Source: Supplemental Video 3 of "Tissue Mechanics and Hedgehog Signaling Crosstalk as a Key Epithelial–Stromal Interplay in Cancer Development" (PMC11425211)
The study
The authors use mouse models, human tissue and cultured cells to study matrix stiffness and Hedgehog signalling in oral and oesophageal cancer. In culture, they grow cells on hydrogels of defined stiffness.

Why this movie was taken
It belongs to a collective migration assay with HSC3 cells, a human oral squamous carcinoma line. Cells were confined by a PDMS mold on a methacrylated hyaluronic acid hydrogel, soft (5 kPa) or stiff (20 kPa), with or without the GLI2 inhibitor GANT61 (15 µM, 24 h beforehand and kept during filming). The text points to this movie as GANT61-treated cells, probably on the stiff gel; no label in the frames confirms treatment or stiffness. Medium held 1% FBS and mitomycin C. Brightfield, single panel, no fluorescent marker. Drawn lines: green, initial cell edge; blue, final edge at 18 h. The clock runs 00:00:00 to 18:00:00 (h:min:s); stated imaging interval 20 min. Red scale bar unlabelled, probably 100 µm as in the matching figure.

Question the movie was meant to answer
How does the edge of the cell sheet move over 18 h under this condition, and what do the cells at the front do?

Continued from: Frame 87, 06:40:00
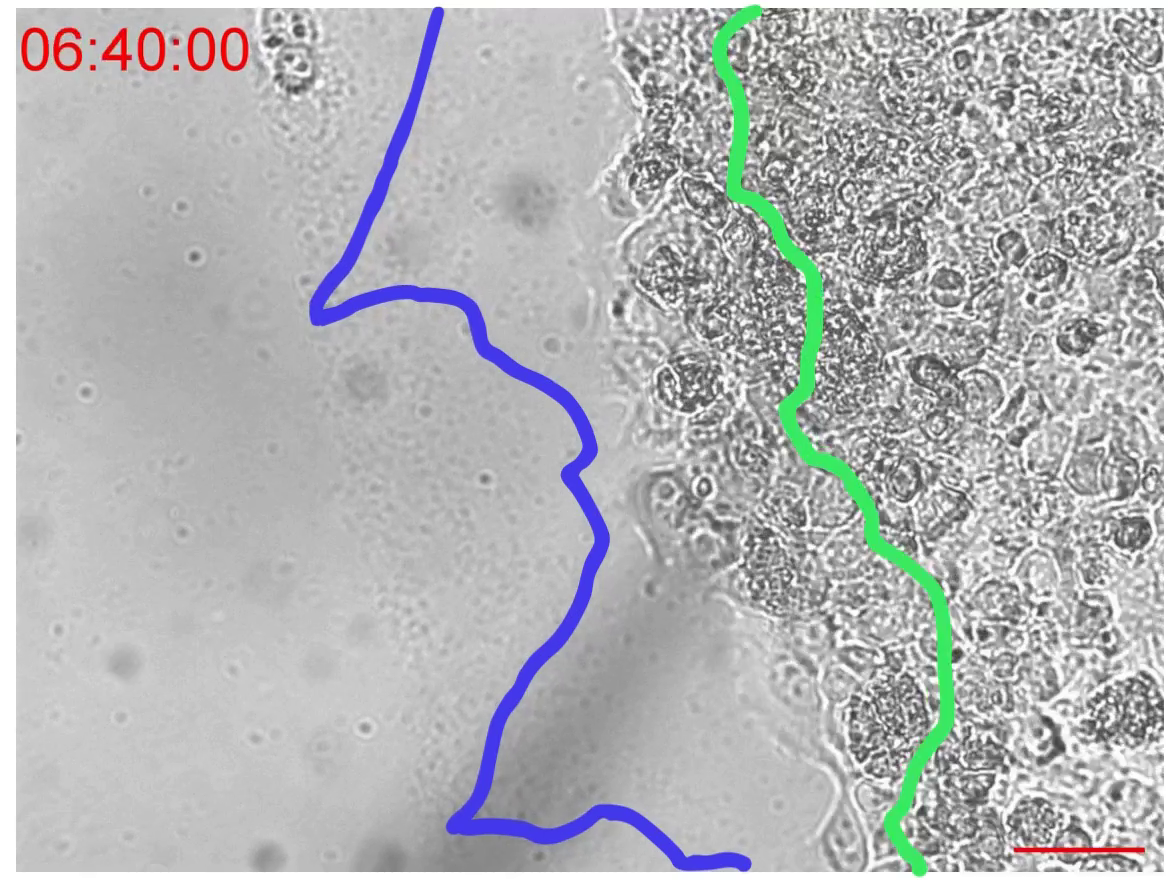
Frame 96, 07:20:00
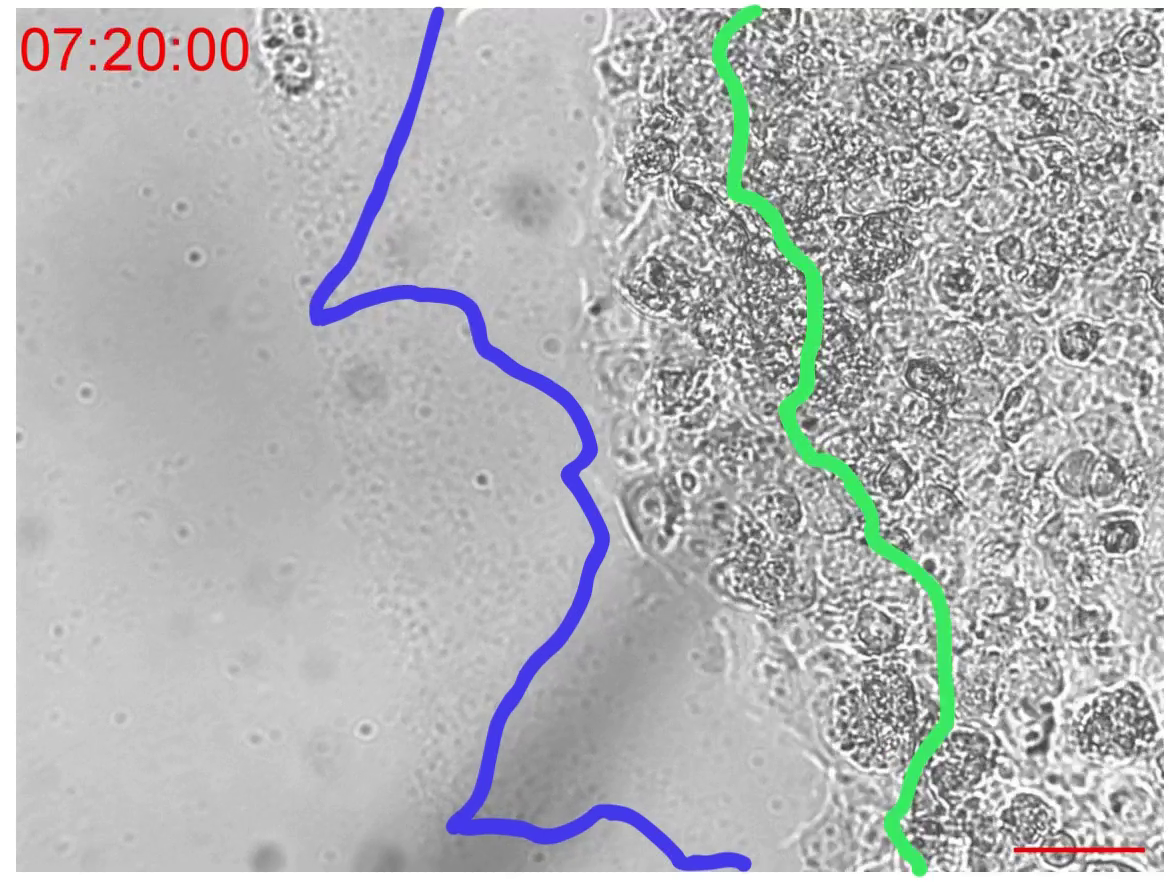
The advance now spreads sideways along the front, as flat lamellae fill the bays beside the middle group. The pale rounded cell in that group moves modestly forward. By 07:20 it is drawn out along the margin, and a smooth, taut rim links it to the granular body. This fits a shared lamella pulled tight between adhesions, possibly with an actin cable along its rim. It favours cooperative advance over a single leader. This stretch is already close to the authors' 18 h outline, so most remaining net gain must occur above and below it.

In the lower bay, the teardrop-shaped margin cell loses its outline and a faint, streaked lamella spreads widely by 07:20, while the thick granular body behind gains little. Protrusion again leads cell bodies. The bulky upper cells creep forward behind an extending ragged lamella.

Behind the front, dark-rimmed cells shift only slightly. Some granular bodies become rounder, so crowding is not relaxing uniformly.

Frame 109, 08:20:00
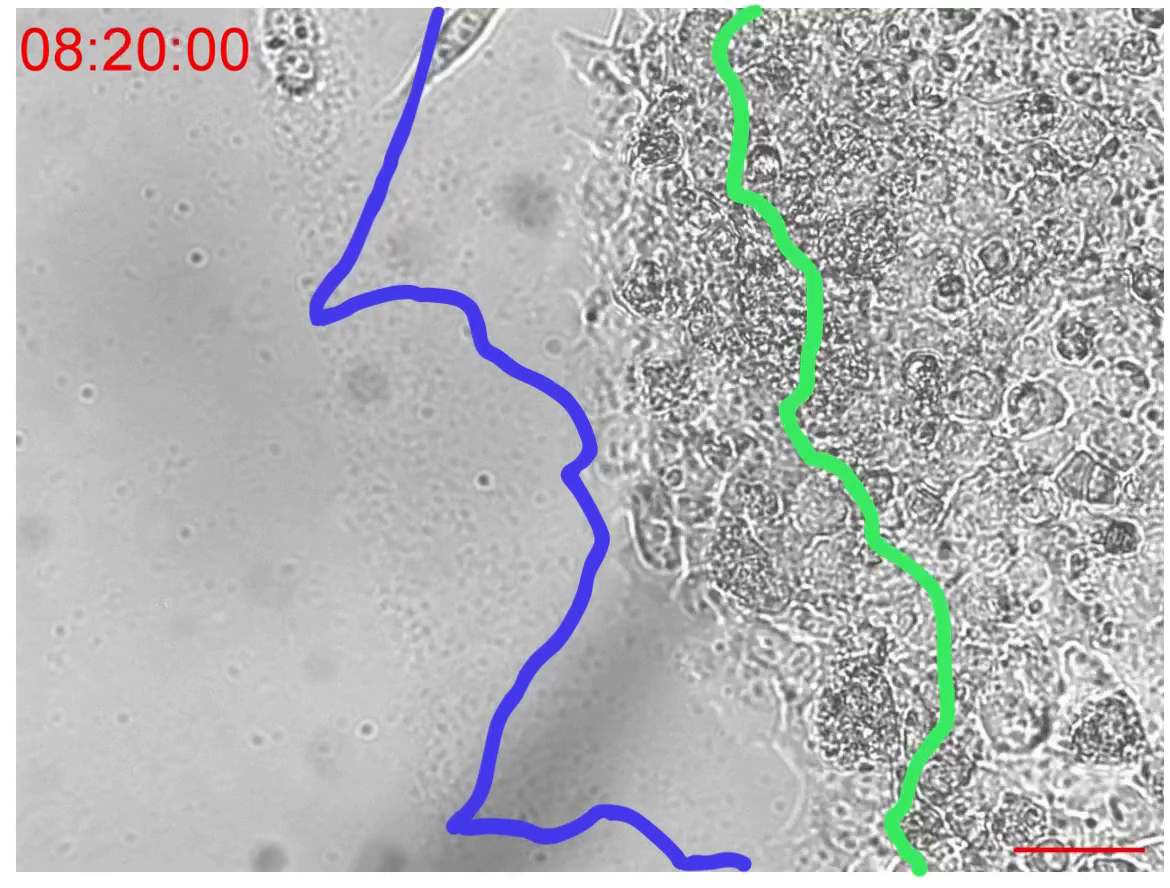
The front now largely pauses and remodels its lamellae, with little net advance. In the middle group, the taut rim shortens and its outer skirt recedes, while the pale cell passes through a compact shape by 07:40 and becomes slender along the margin by 08:00. Partial adhesion loss followed by actomyosin recoil would explain this; the group has not become a sustained leader.

The upper margin puts out several thin, pointed projections by 08:20, either new protrusions or strands left by local retraction. In the lower bay, the lamella's rim sharpens and curls at 08:00, then flattens by 08:20, while the granular body behind edges forward and merges in outline with the dark-rimmed cell above it.

Rear cells barely translate, but some change shape: two gain broad, rounded, pale outlines, probably by spreading or swelling. Ahead of the sheet, a spindle-shaped cell enters from outside the field; whether it is detached from the sheet cannot be seen.

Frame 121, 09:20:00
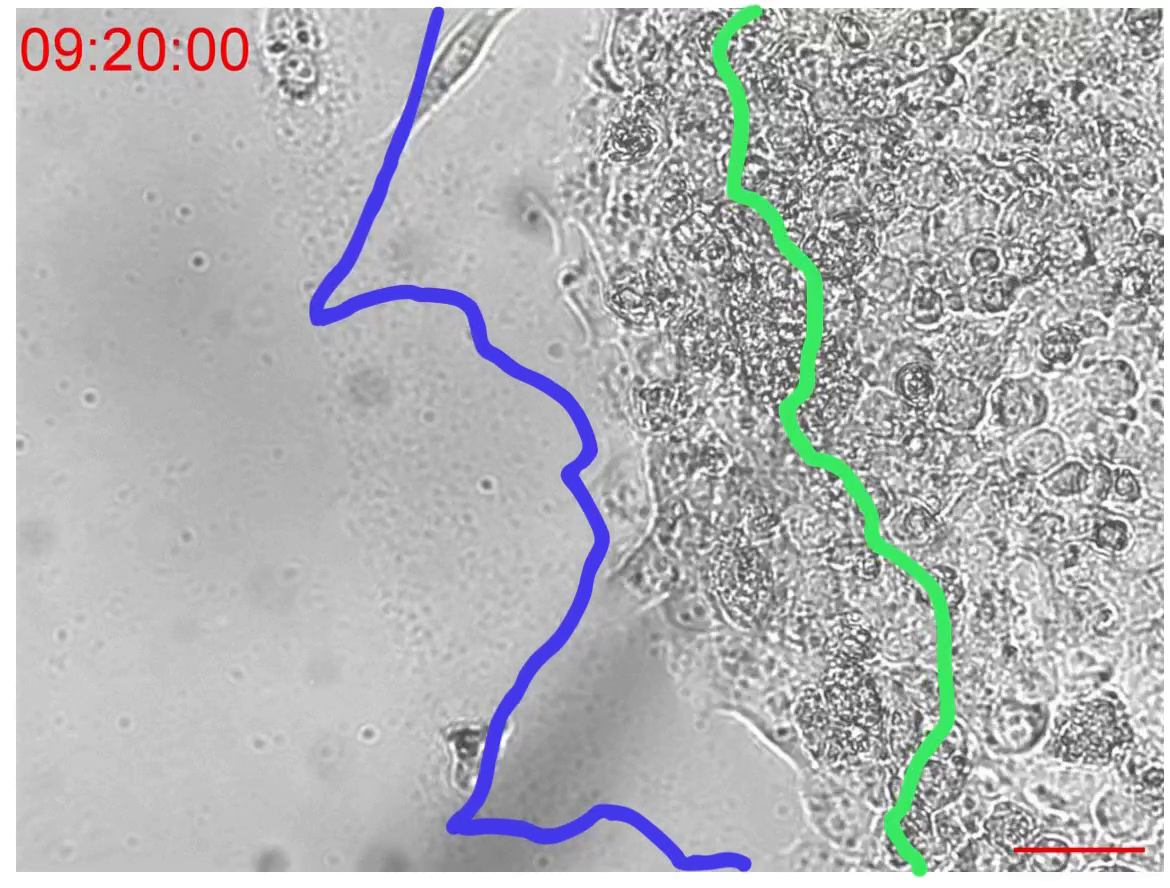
The front comes out of its pause by respreading, and its largest gain shifts to the upper margin. Ahead of the bulky cluster, a small dark body that has sat in the thin margin since before the pause is carried forward by nearly 20 µm, and by 09:20 a broad, thin lamella with sharp curved rims reaches well beyond the granular cells. Those cells edge forward more slowly, so new adhesion again precedes cell-body movement. The small body probably rides on or in the lamella and marks how the margin moves, rather than being a new leader.

In the middle group, the slender cell gives way to two rounded cells at the margin by 08:40 to 09:00. By 09:20 they have flattened into a smooth-edged lamella with short strands reaching onto the gel, which fits temporary adhesion loss followed by re-adhesion. In the lower bay, a sharp rim lengthens along the lamella while the granular body inches forward.

The dense patch and several dark-rimmed rear cells move toward the gap a little faster than before, so following has picked up. The spindle cell ahead comes further into the field. A small angular body appears abruptly on the gel by 09:00 with no link to the sheet; it is probably a settled cell or fragment rather than an escaped leader.

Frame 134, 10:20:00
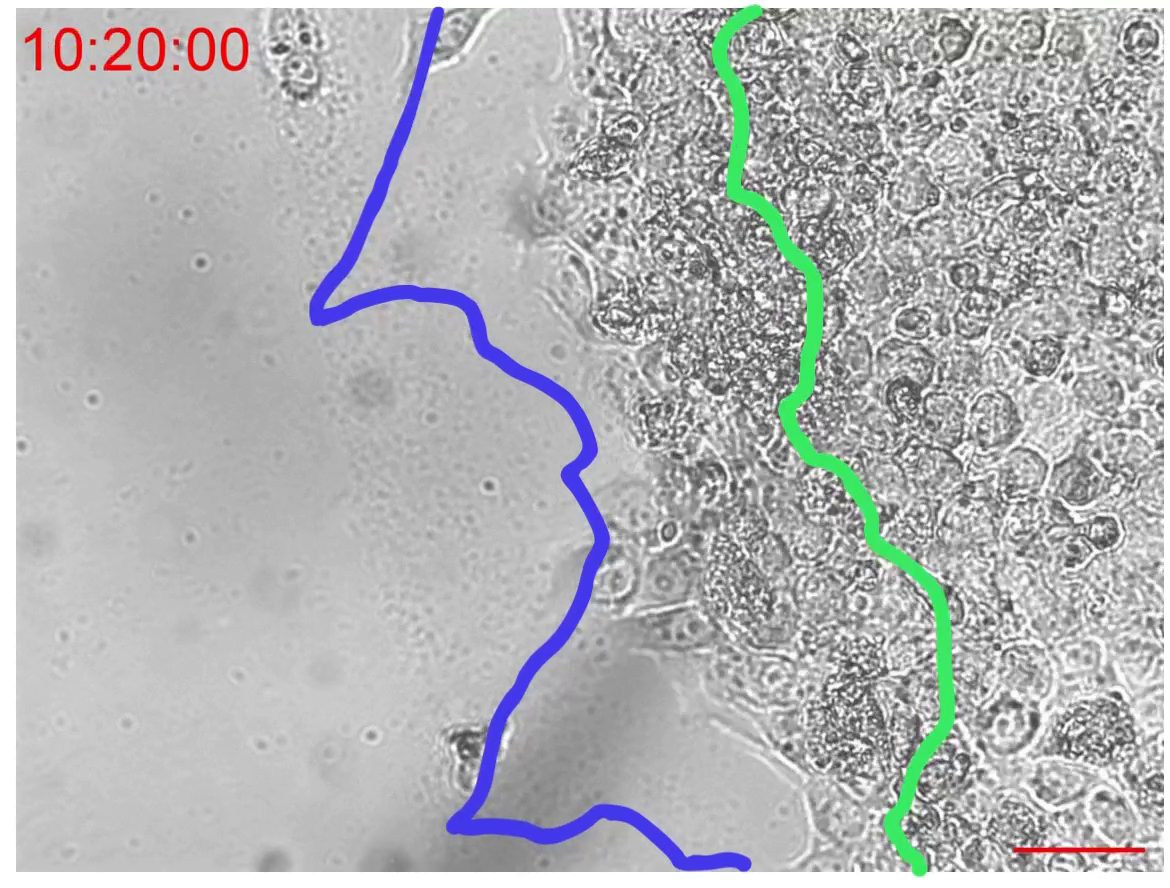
The middle group becomes the front's furthest point, while the bulky upper cells catch up with lamellae laid down earlier. In the middle, a rounded cell bulges from the smooth edge by 09:40. By 10:00 it has reached the authors' 18 h outline, with thin strands bracing it to the gel. A second rounded cell follows close behind, and a straight, taut rim joins them to the sheet. This fits adhesion-anchored shared pulling.

The upper granular cells advance about half a cell diameter, narrowing the lamella ahead, while new thin rims appear above them. By 10:20 the cells there have reached a blurred dark spot that has lain on or in the gel since the start of the assay. The lower bay's rim lengthens into a concave arc, but its granular body barely moves, so protrusion there has yet to pull cells along.

Several rear cells shift slightly toward the gap, and some broaden into pale, smooth outlines, probably by flattening as crowding eases. The spindle cell shortens and largely leaves the field, whereas the angular body stays put, weakening any leader role.

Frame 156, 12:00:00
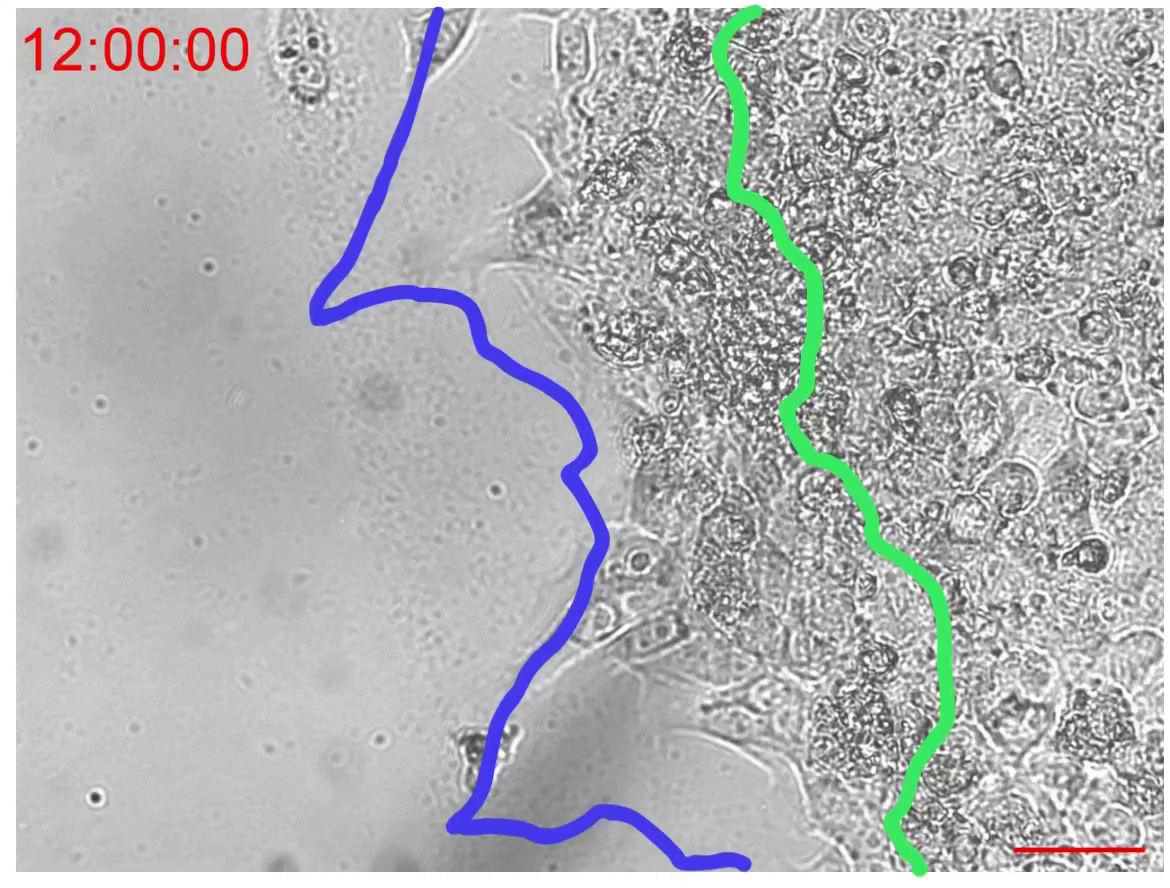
The front is now spreading more than it is carrying its cell mass forward. In the middle group, the lead rounded cell is drawn out by 11:00, with a thin process reaching just past the authors' 18 h outline. A neighbour becomes elongated behind it, and by 12:00 a long, thin rim slants from the group toward the lower bay. The cells are probably being pulled between their gel adhesions and their junctions with the sheet, so leadership still looks shared.

In the lower bay, angular cells with pointed extensions spread out behind an advancing lamellar rim, while the granular body stays nearly put. At the upper margin, the cells overrun the blurred dark spot that has been fixed on or in the gel since 00:00. It takes on a granular texture by 11:00 as they cover it, and by 12:00 concave lamellae and long strands converge on it. The spot does not move with the front, so it is probably debris or a gel flaw that the cells grip as an anchor, and not a leading cell.

The bulky upper cells and the dense patch gain little, as do most rear cells, which now move at about 5 µm/h or less. Protrusion has outrun following, and any traction at the edge has yet to pull these rows forward.

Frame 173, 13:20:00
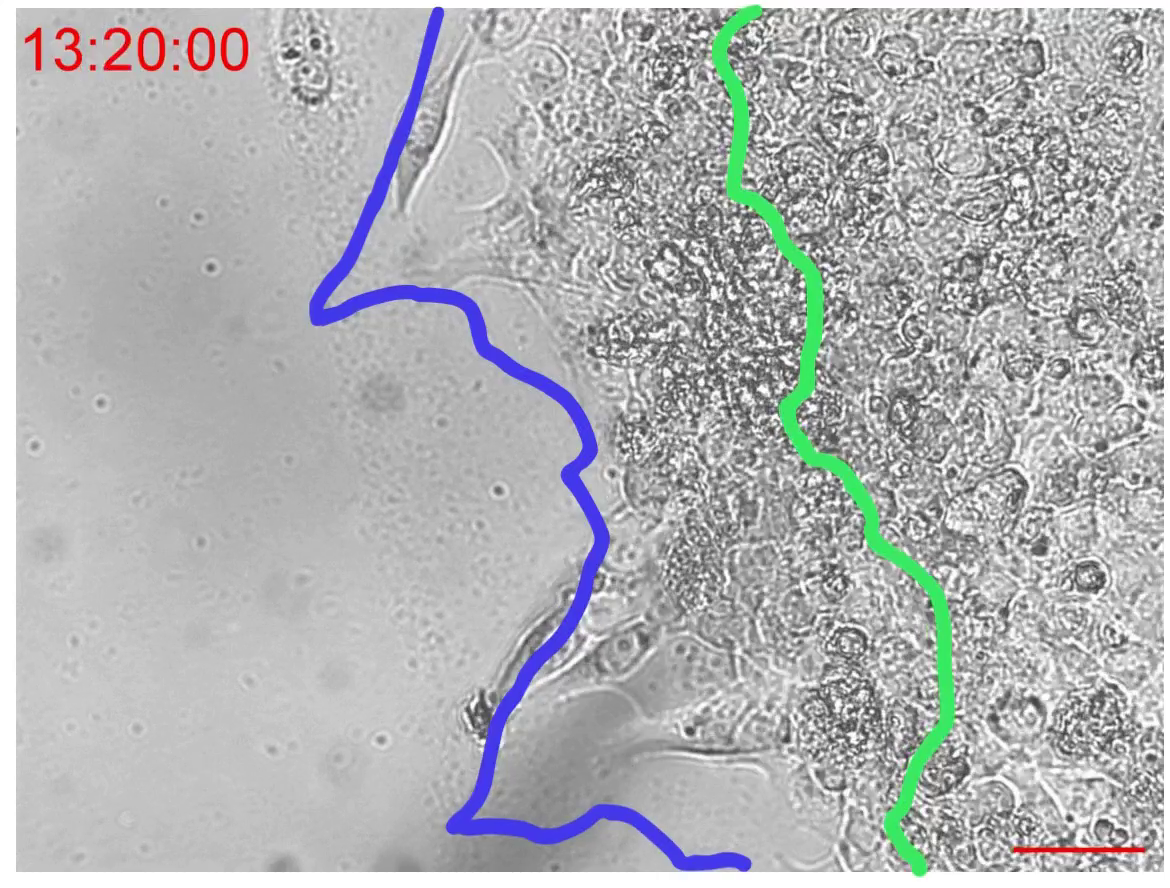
The front now advances by stretching individual cells, while parts of the sheet between them give way. From 12:40, a slender cell in the middle group draws out along the authors' 18 h outline, and by 13:20 its body lies partly beyond it. It still appears joined to the group, so its lead is stronger but not independent. The angular body ahead, fixed to 12:20, rounds up by 12:40 and starts to shift before the cell's tip visibly touches it; by 13:20 the two meet. Specks on the gel beside it stay in place, which argues against the gel being dragged. Either a process too thin to see pulls on the body, or it is a loosely attached cell moving by itself.

In the lower bay, the lamella's arc sharpens into a long, straight process while the margin below recedes. This fits firm anchorage in one place and adhesion loss with actomyosin recoil beside it.

At the upper margin, the fixed dark spot becomes less distinct under the cells that cover it, and a rounded lamella spreads ahead. A spindle cell reaches in from outside the field; its connection is unseen. The middle granular body follows by roughly 20 µm, but the dense patch and most rear cells gain little.

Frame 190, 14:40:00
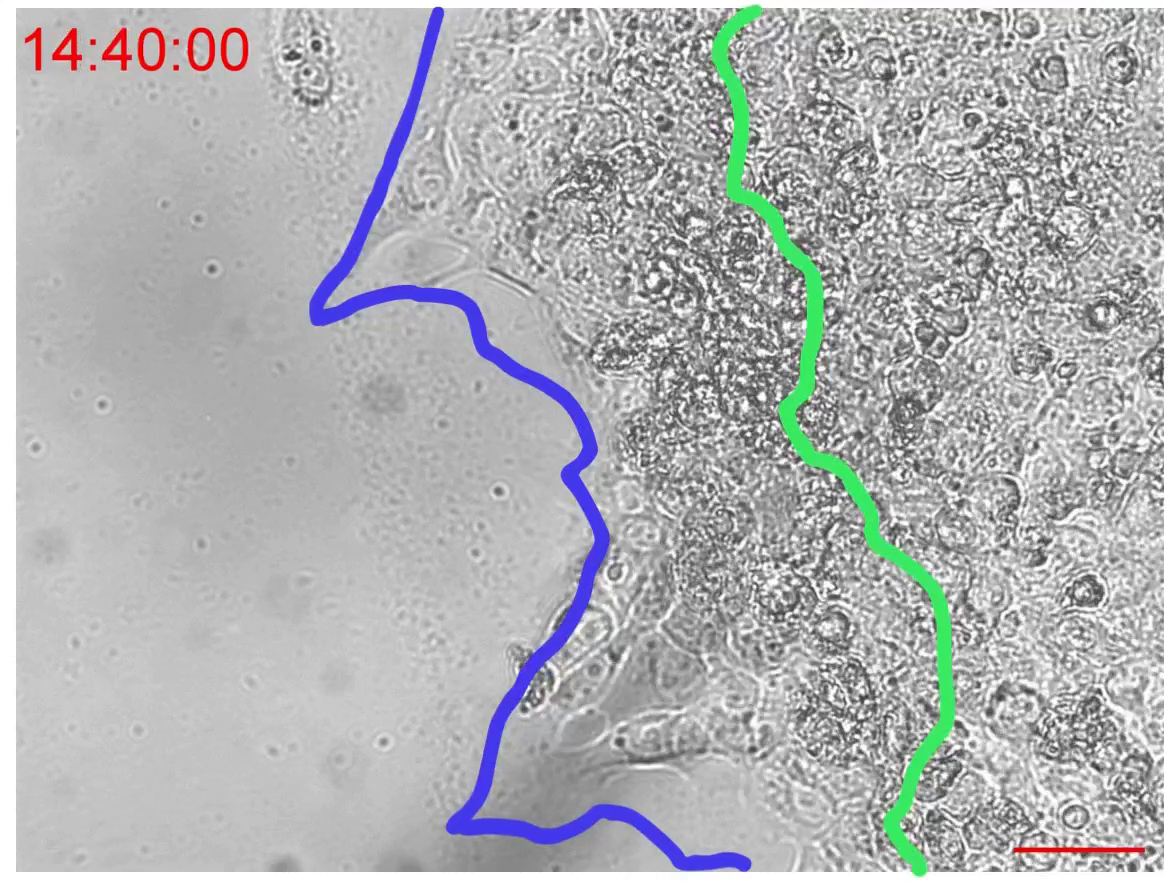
The front now consolidates: cells fill the spaces behind their most extended protrusions, while the foremost cell gives ground. The slender cell of the middle group shortens, and by 14:40 most of it lies back at or behind the authors' 18 h outline. The angular body, now touching its tip, is carried about 40 µm toward the sheet by 13:40, while specks on the gel beside it do not move. Contraction with partial adhesion loss fits the cell, and direct pulling fits the body better than gel deformation does, though its own movement is not excluded.

In the lower bay, a flat polygonal cell becomes clear by 14:20. By 14:40 another fills out along the long process, while the curved lamella shrinks to a small lobe. Anchored edges are thus becoming occupied by spread cell bodies.

At the upper margin, the spindle cell draws closer to the sheet by 14:00, then loses its outline as pale, flattened cells and a broad lamella reach the final outline. It has probably spread and joined them. The dense patch loosens, but rear cells and the lower granular body move little.

